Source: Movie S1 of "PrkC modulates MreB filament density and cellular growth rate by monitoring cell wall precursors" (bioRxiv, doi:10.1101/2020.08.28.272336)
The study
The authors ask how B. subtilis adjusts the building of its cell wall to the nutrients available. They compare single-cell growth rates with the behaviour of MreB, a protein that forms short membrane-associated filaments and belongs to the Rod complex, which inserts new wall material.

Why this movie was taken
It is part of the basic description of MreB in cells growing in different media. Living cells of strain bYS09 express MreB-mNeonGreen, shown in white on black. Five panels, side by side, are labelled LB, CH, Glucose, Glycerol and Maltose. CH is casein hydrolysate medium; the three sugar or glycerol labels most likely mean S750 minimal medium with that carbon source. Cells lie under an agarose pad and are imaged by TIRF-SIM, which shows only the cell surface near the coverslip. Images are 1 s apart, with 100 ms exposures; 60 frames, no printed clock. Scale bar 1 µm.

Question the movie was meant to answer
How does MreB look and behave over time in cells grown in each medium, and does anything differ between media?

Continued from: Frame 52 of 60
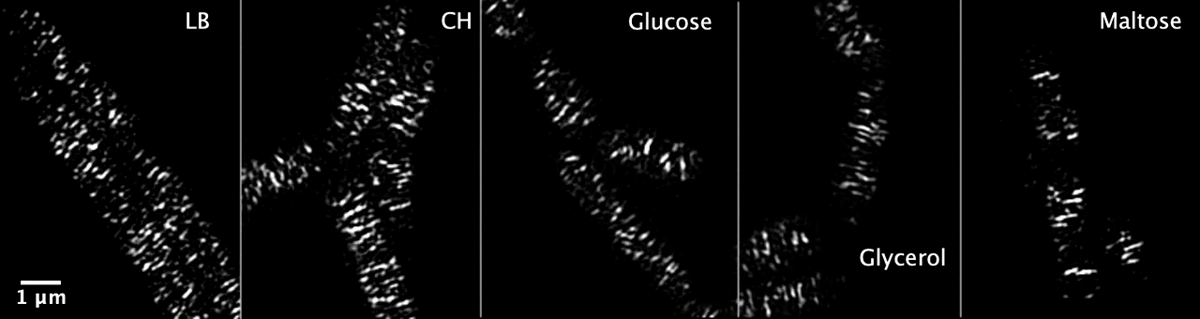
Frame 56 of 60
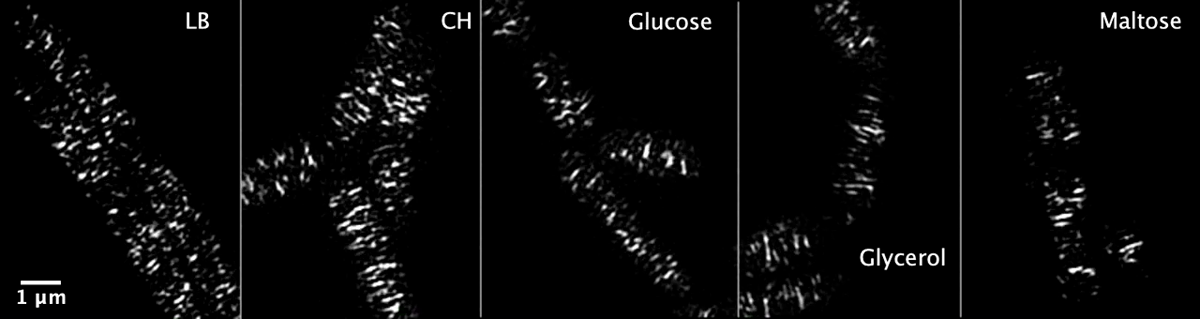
Two Rod complexes in the small CH cell beside the junction now appear to pass each other, answering the question left by the last note. The short band made by MreB filaments arriving from opposite sides stays compact for about two seconds, then opens into two pieces. One heads inward and the other toward the outer flank, leaving their centres nearly 0.5 µm apart. Each piece seems to continue on its original course at roughly 80–100 nm/s, which favours neighbouring tracks over joining, although breakage or reversal is possible.

Elsewhere, a bar near the junction end of the leftmost cell slides about 0.3 µm inward from one flank with a fainter piece behind it. Another, in the cell below the junction, covers a similar distance toward the flank facing the small cell. At the small cell's junction-facing end, a faint, curved line spreads across too abruptly for transport, so pieces probably link there.

The long maltose bar's leading end has stopped at the flank while its trailing end closes by a further 0.1 µm. It is probably rounding out of TIRF, as bars do in CH but several times more slowly.

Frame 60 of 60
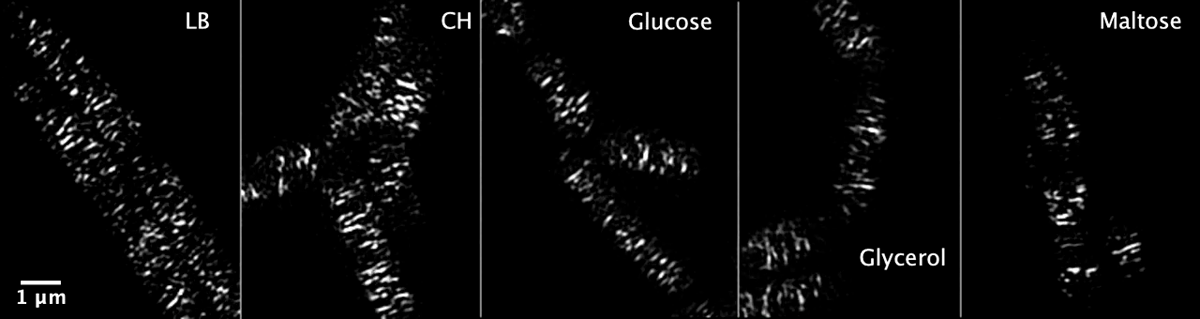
Rod complexes in the CH cells end the movie as they began, circling the wall independently. In the small cell beside the junction, a short MreB bar slides nearly 0.4 µm toward the outer flank in four seconds (roughly 90 nm/s), briefly linking with a piece behind it that then lags. A bright bar just below hardly moves.

At the junction end of the next cell, two parallel bars move about 0.2 µm inward from the outer flank, slower at about 45–60 nm/s. Further along, a band's inner end closes toward the facing flank, leaving a short remnant, probably as filaments round out of TIRF.

The long maltose bar parts into two bright pieces that stay end to end, so it was probably more than one filament.

Over the minute, all five media keep circumferential, moving filaments. Bars per visible area are similar in LB and CH and about a third fewer in maltose, which would fit nutrients setting the number of insertion sites. Moving bars are also fastest in CH and slowest in maltose, where more of them rest, but LB bars are slower than those in CH, so speed does not simply follow richness. One field per medium cannot settle either point. The signal falls by 20–40%, probably by bleaching.

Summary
*B. subtilis* elongates by inserting peptidoglycan along its cylindrical sides. In earlier work, MreB filaments guide the Rod complexes that do this, and wall synthesis drives them around the girth. Here, MreB forms short bars, mostly across the cell axis, in all five media from 0 to 59 s, while cell outlines barely change. In every medium, bars slide along their own length toward both flanks. In CH they often reach 50–90 nm/s. Some travel in opposite directions in one cell (by 12 s), within half a micrometre of each other (by 18 s). Bars shorten at flanks, probably rounding out of TIRF, and others seem to enter there (22–25 s). Long bands form and split within seconds, so they are probably mostly chance alignments. Oppositely travelling filaments passed each other in maltose (39–47 s) and apparently in CH (48–55 s). Some bars slide, then stop and stay put beside moving ones (from about 23 s in CH), and others fade within the visible surface (15 and 21 s). Wall insertion thus appears to run through many independent, short-lived sites.

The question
The movie answers partly. Circumferential, moving MreB bars occur in every medium, so basic organisation does not depend on nutrients. Bars per visible area are similar in LB and CH, lower in glucose and glycerol, and about a third lower in maltose, mainly because maltose cells have bare gaps; within their bar groups the spacing is much the same. This fits more insertion sites in richer medium, but TIRF samples each cell only partly, contrast may differ between panels and the signal fades by 20–40%. Speed also differs in these fields: moving bars typically travel about 55 nm/s in CH, 40 in LB, 35 in glucose and 30 in glycerol and maltose. About a third of maltose bars are nearly stationary, against about a fifth elsewhere. Because LB is slower than CH, speed does not simply follow richness, and one field per medium cannot separate nutrients from temperature or preparation. Earlier work on other MreB fusions found constant density and nearly doubled speed in LB over minimal medium [PMC5467245], so many cells and fields are needed.

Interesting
1. In one CH cell, two filaments slid side by side, then stopped and stayed put for about 10 s or more while others moved within half a micrometre (frames 19–40). The pause is fairly certain, its cause is not: lost synthesis, or opposed synthases on one filament, as proposed from single-molecule work that saw frequent pauses and reversals [PMC11208587]. Two-colour tracking of MreB with PBP2A or RodA, at varied RodA levels, would test this.

2. Oppositely moving filaments passed each other, clearly in maltose (frames 40–48) and probably in CH (frames 52–56). Rod complexes may use neighbouring tracks without blocking one another. Confidence is good for maltose and moderate for CH, where breakage or reversal could look similar. Sparse labelling with faster imaging would preserve filament identity.

3. Long maltose bars look fixed but some creep: one crossed about half a micrometre at 20–25 nm/s (frames 1–28), and another, near full width, moved similarly before parting in two (frames 44–57). Scarce precursor might slow synthesis or leave more filaments idle. Confidence in the movement is high, in the cause low. Speed and paused fraction could be measured in many cells, then again after titrating precursor synthesis within one medium.

